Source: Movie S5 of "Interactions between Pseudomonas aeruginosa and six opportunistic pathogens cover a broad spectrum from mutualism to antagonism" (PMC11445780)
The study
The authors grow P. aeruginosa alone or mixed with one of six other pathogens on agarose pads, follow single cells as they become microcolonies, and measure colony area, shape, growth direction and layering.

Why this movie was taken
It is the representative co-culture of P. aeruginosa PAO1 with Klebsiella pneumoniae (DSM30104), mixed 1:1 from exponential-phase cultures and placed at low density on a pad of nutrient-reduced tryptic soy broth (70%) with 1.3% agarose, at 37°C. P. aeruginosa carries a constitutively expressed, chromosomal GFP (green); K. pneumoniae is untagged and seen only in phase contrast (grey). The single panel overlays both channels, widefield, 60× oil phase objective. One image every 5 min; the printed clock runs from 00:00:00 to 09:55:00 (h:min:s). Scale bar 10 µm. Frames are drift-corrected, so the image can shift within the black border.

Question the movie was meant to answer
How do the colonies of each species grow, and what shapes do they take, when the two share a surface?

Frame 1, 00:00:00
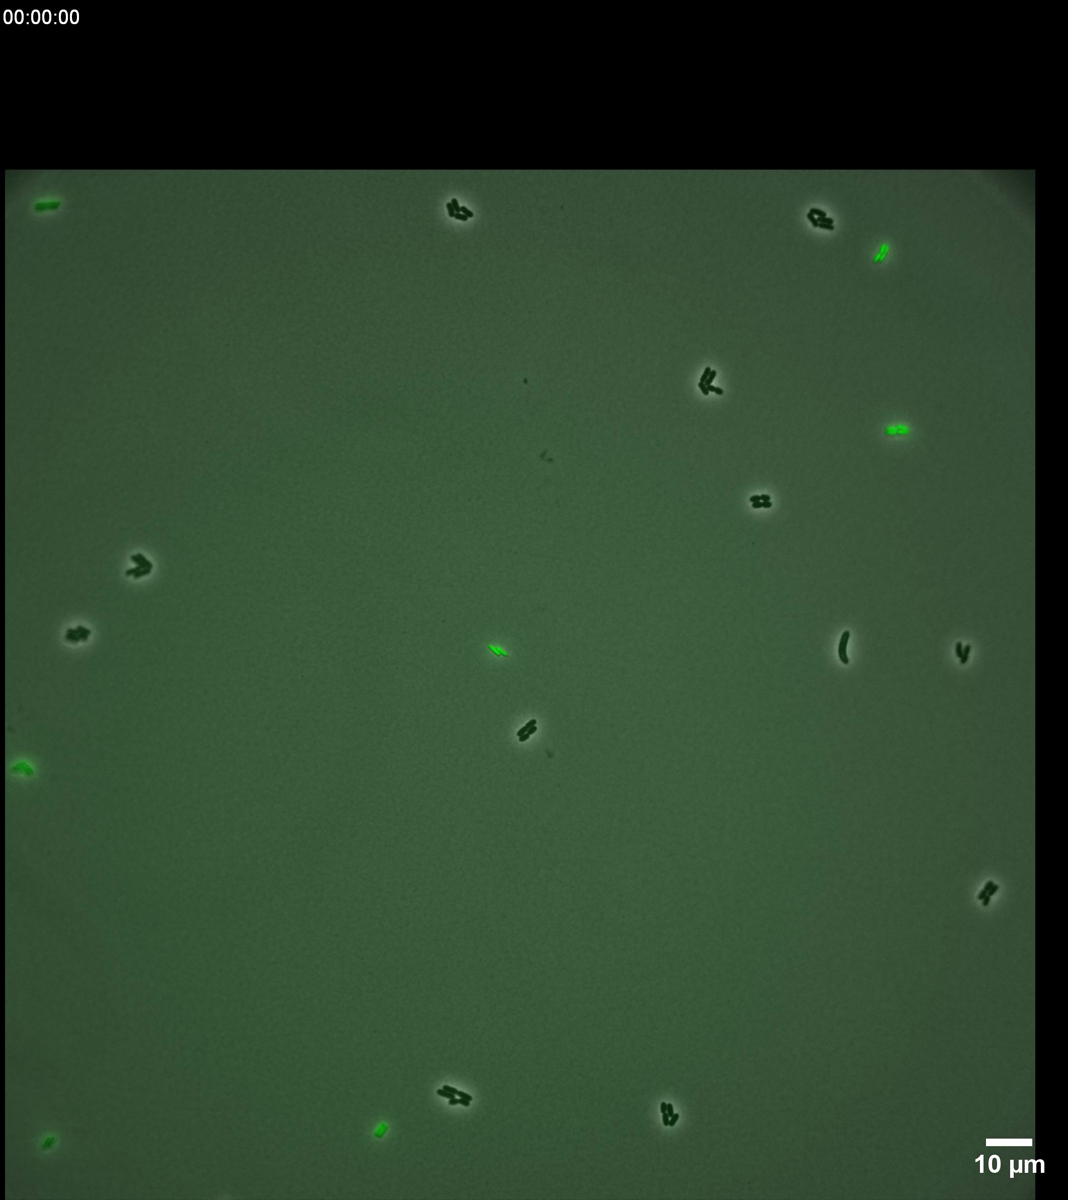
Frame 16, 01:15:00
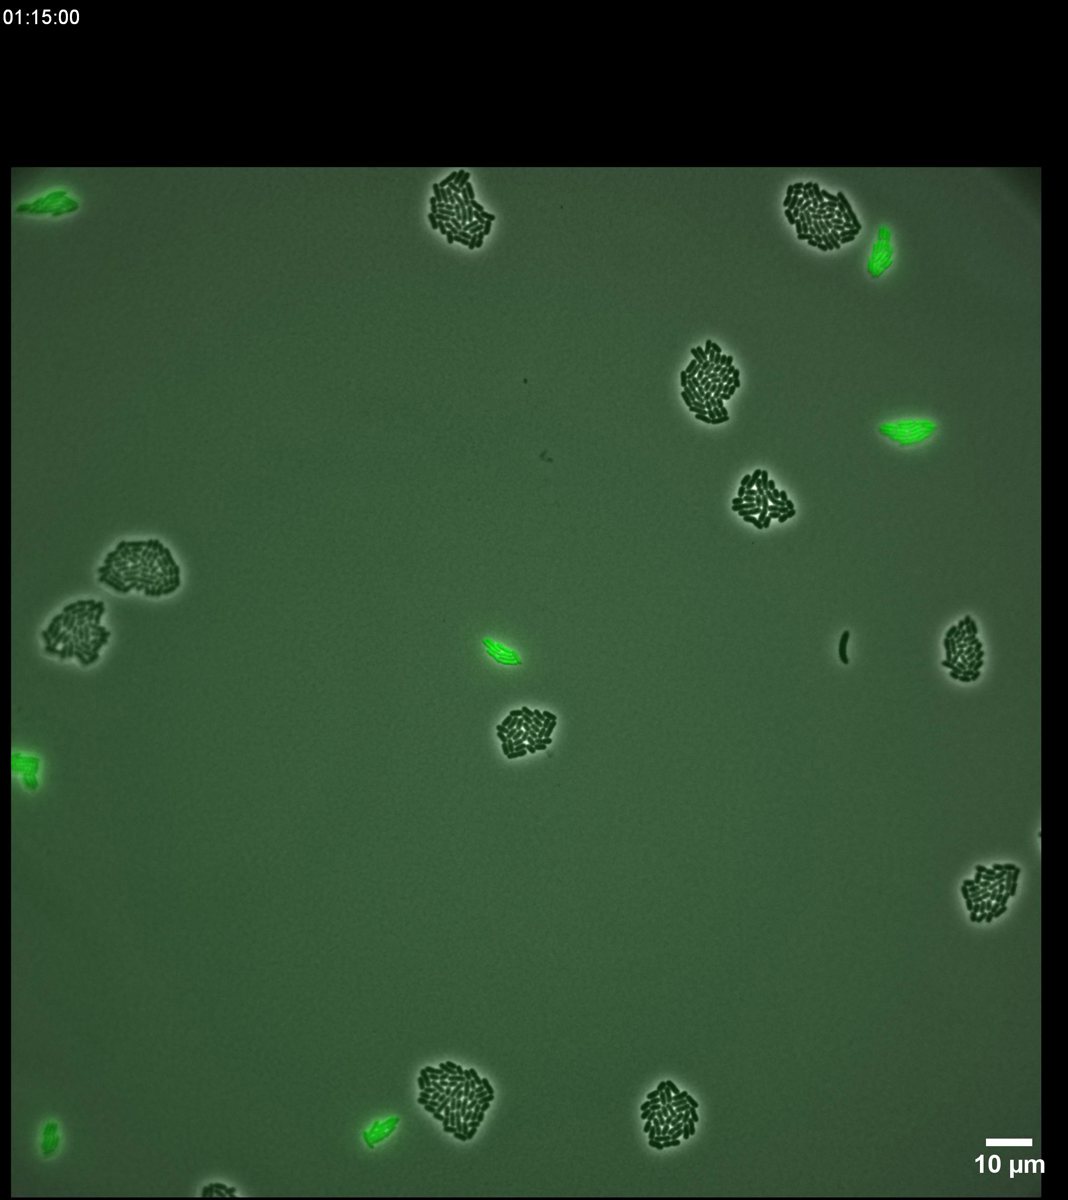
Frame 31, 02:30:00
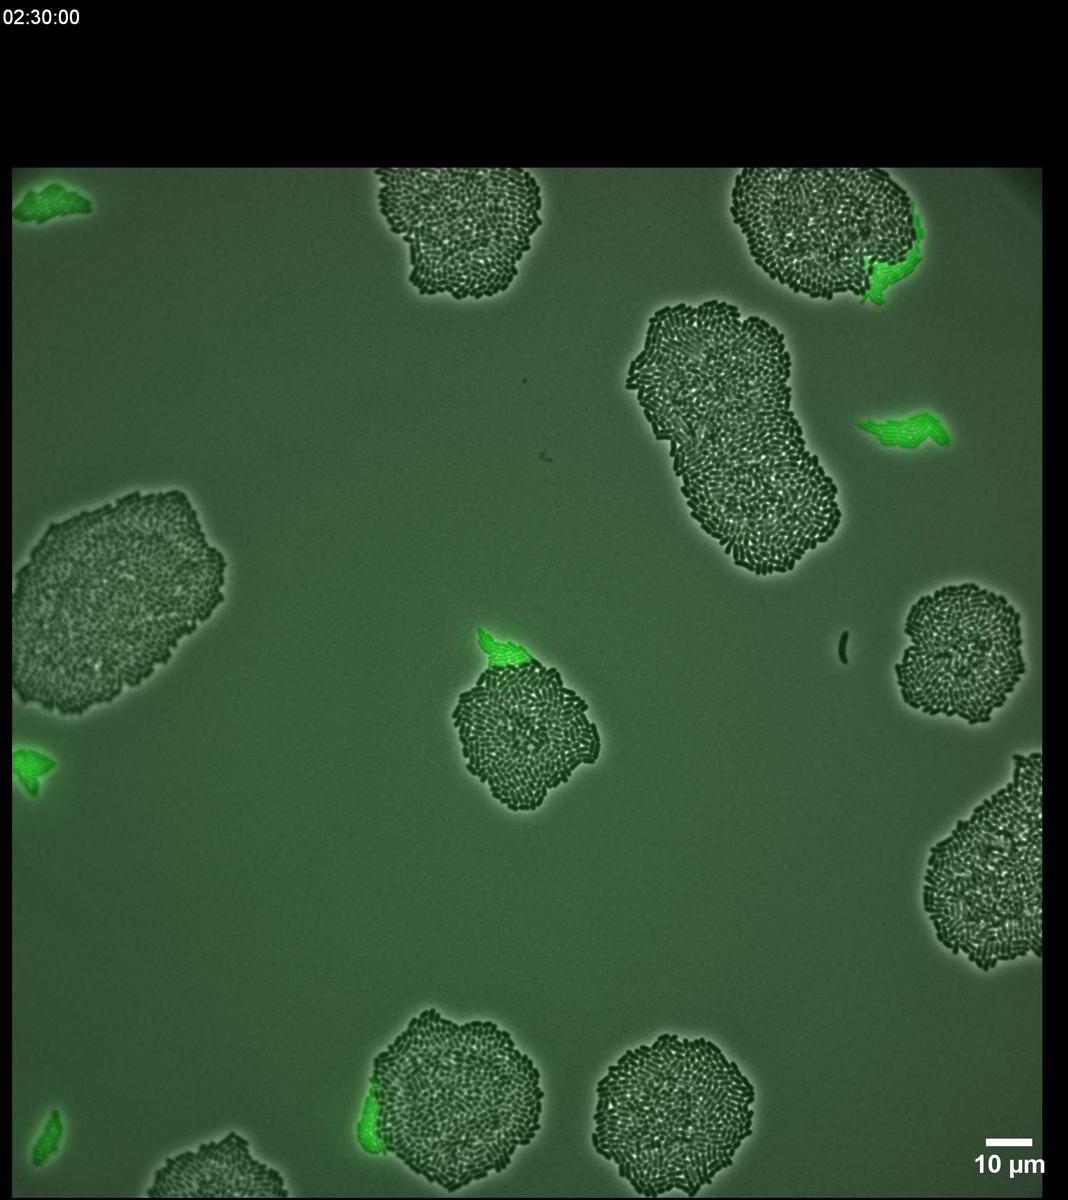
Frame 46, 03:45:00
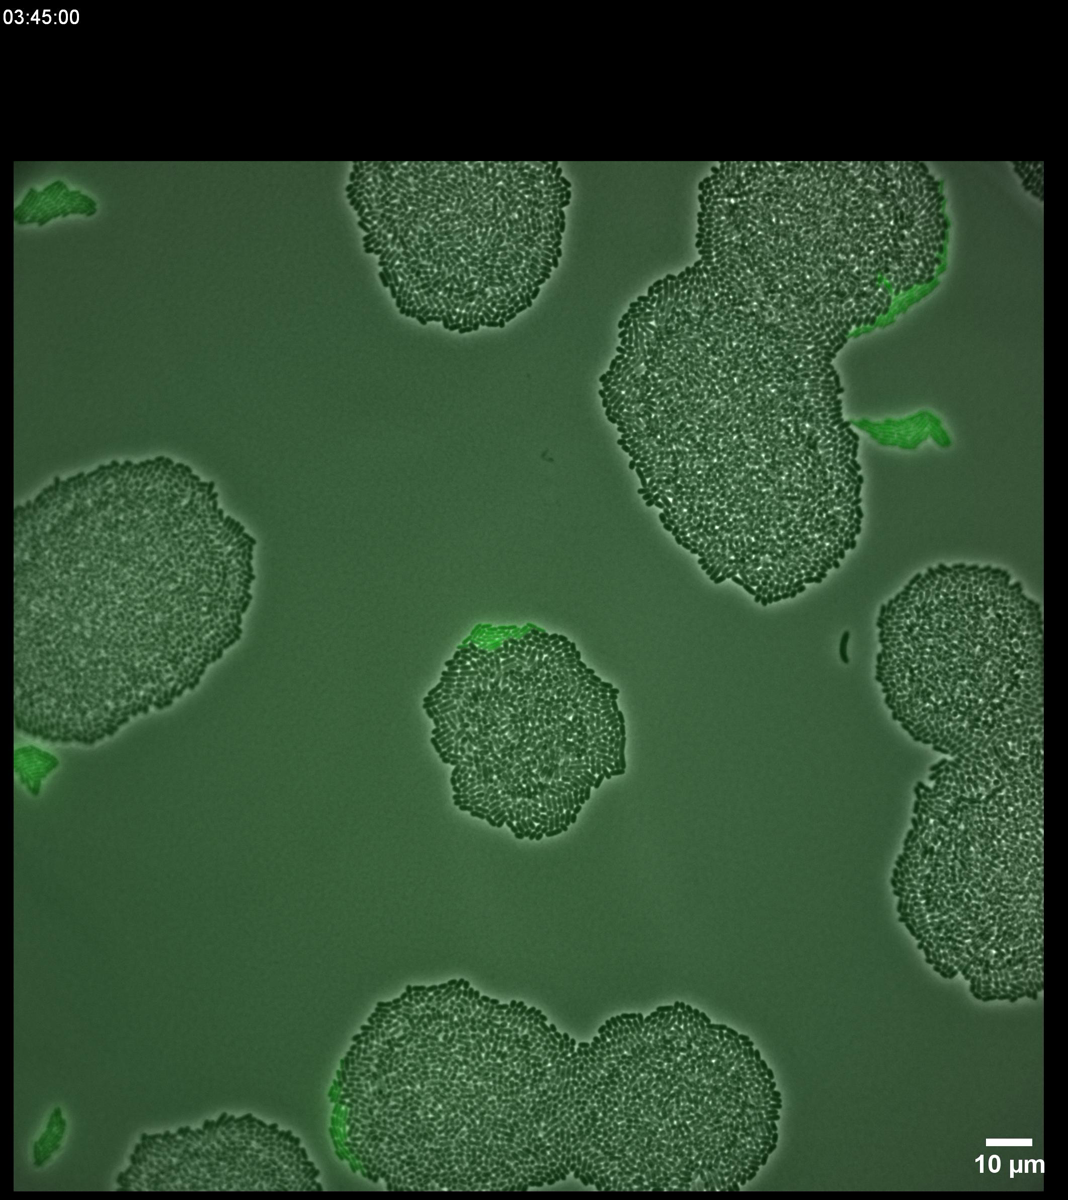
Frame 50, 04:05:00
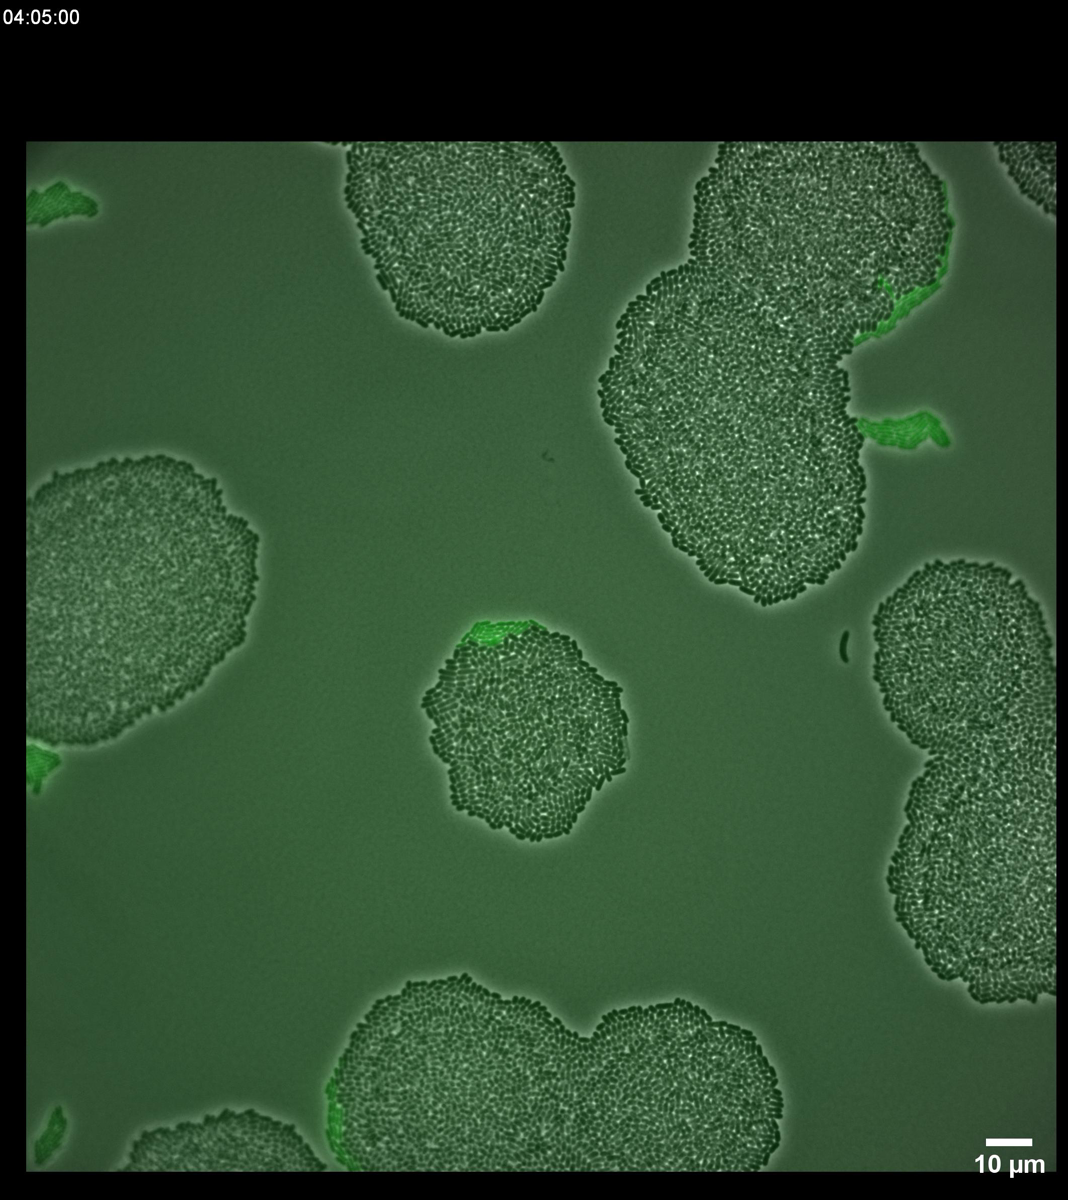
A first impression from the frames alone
GFP falls too abruptly in non-growing cells to be dilution or failed maturation alone, suggesting quenching such as cytoplasmic acidification. Seen (earlier notes): GFP drops by roughly a quarter between about 01:35 and 01:50, just as area growth stops, then fades more slowly. Established: mature GFP stays fluorescent without oxygen, stable GFP is not diluted without growth, and many GFP variants dim at acidic pH. Inference: lack of oxygen would stop new GFP maturing but would not by itself darken existing GFP. The fast step followed by slow fading is also not what constant bleaching alone predicts. Acidification of P. aeruginosa, from Klebsiella fermentation acids or lost respiration, would link the arrest and the dimming. Bleaching no longer balanced by synthesis, or a display or focus change, remains possible.

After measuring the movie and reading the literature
Bacterial glow dims suddenly as growth stops
Within about 15 minutes of their growth collapsing, all 7 measured Pseudomonas colonies in this movie lose green light together, just as the partner species briefly slows too; this points to a pad-wide change such as running out of oxygen, but neither oxygen nor acidity was measured.

The cause of the dimming cannot be tested here: there is no pH, oxygen or red-channel signal. What can be tested is whether GFP really drops, and it does.

P. aeruginosa colonies beside K. pneumoniae stop enlarging at about 1 h 40 min. Total GFP peaks at frame 21 in 7 of 7 colonies, touched or not, and falls 9-27% in 15 min. In the clean, untouched right colony the mean falls 25% (frames 20-24) but total GFP only 14%; the rest is dilution by residual growth. So the cells were arresting rather than already non-growing. GFP is then near-flat in that colony (others lose 1-2% per frame), falls faster from frame 32, and rises slightly after frame 88. Part of that rise is haze, because untagged cells and empty pad brighten too.

Clipping, gain and focus do not explain the step. Failed maturation cannot lower a total. Steady bleaching does not give a step then a plateau, and an isolated colony in the E. coli movie holds its GFP through 40 further exposures.

The partners give the best clue. Between frames 21 and 22, 7 of 7 trackable K. pneumoniae colonies halve their growth, and 5 of 5 that can be followed resume. A short frame interval could mimic this. The one tracked E. coli colony slows for three frames at its own GFP step and then resumes; A. baumannii colonies stop for good at about the time P. aeruginosa slows. Oxygen running out in a sealed frame would do this: aerobes stop, facultative species pause and then ferment. That is inference.

The step is strong in the E. coli movie (4 of 4 colonies, 20-25%), weak with S. aureus (1 of 1) and E. faecium (2 of 2), absent with A. baumannii (0 of 3) and B. cenocepacia (0 of 2, but clipped). S. aureus shows no pause and E. faecium hardly any. A. baumannii counts against oxygen loss alone, although continued growth may mask a dip there.

Acidification fits the speed and the strong steps with mixed-acid fermenters, but low-oxygen GFP photochemistry and a pause in synthesis with bleaching remain open. Monoculture is also dimmer at 5 h in Fig 2A, so partner acid is not needed for all dimming.

The paper reports the arrest but not the brightness. The nearest opened work concerns oxygen-dependent GFP maturation in P. aeruginosa, not a sudden loss from mature GFP. A pH-insensitive reporter, an oxygen sensor and buffered pads would decide it.

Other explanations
1. Bleaching unmasked by a pause in synthesis (about 15%): against, -5,-9,-1%/frame then near 0 in the right colony, and the isolated E. coli-movie colony holds +0.1%/frame over f80-119 without growth. For: the partners' growth pauses at the same time, and six of seven main colonies decline 1-2%/frame after the step; A. baumannii and B. cenocepacia also lose about 1%/frame late.
2. Low-oxygen green-to-red GFP photochemistry (about 20%): known in bacteria. Against: should continue at each exposure. No red channel, so untested.
3. Failed maturation alone (<5%): cannot lower total GFP; dilution explains half the MEAN drop only.
4. Focus, lamp or gain (<5%): checks argue against.
5. Leakage, lysis or proteolysis (about 10%): outlines kept; not tested per cell.
6. Contact with the partner: not required, untouched colonies step at the same frame.
7. Partner acid as the only cause: weakened by gradual dimming with A. baumannii and B. cenocepacia (mainly dilution, total flat) and by Fig 2A monoculture.

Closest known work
Nearest opened: PMC10623331 (passages): GFP cannot mature without oxygen in P. aeruginosa. Same organism and oxygen dependence; it does not, in the passages read, describe a rapid loss of light from mature GFP. PMC7405548 (passages): low-oxygen EGFP photoconversion, seen originally in bacteria; a rival mechanism, in vitro. PMC11445780 (source, opened): same movies, growth and shape only. PMC12407999 (passages): P. aeruginosa inhibits K. pneumoniae through phenazines; opposite direction. Not opened, search openings only: PMC4914982 (GFP loses brightness at low pH), PMC4694651 (pHluorin in acid-stressed E. coli), PMC8426923 (S. aureus/P. aeruginosa on pads). Left as new: a synchronous step loss of total GFP at arrest, coincident with a partner growth pause, in this movie and the E. coli movie. Seven searches found no such report.

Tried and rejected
Contact as trigger. Clipping, gain, focus. Steady bleaching. 'Every arrest gives a step': 0 of 3 A. baumannii-movie colonies. 'Only with fermenters': dropped, since B. cenocepacia is clipped, A. baumannii may be masked, and S. aureus/E. faecium dips are weak. 'Late recovery proves reversible quenching': narrowed, because partner cells and pad also brighten. First tracker gave no output; B. cenocepacia partner masks were noise; one K. pneumoniae track (722,985) was too noisy and one (47,816) jumped.

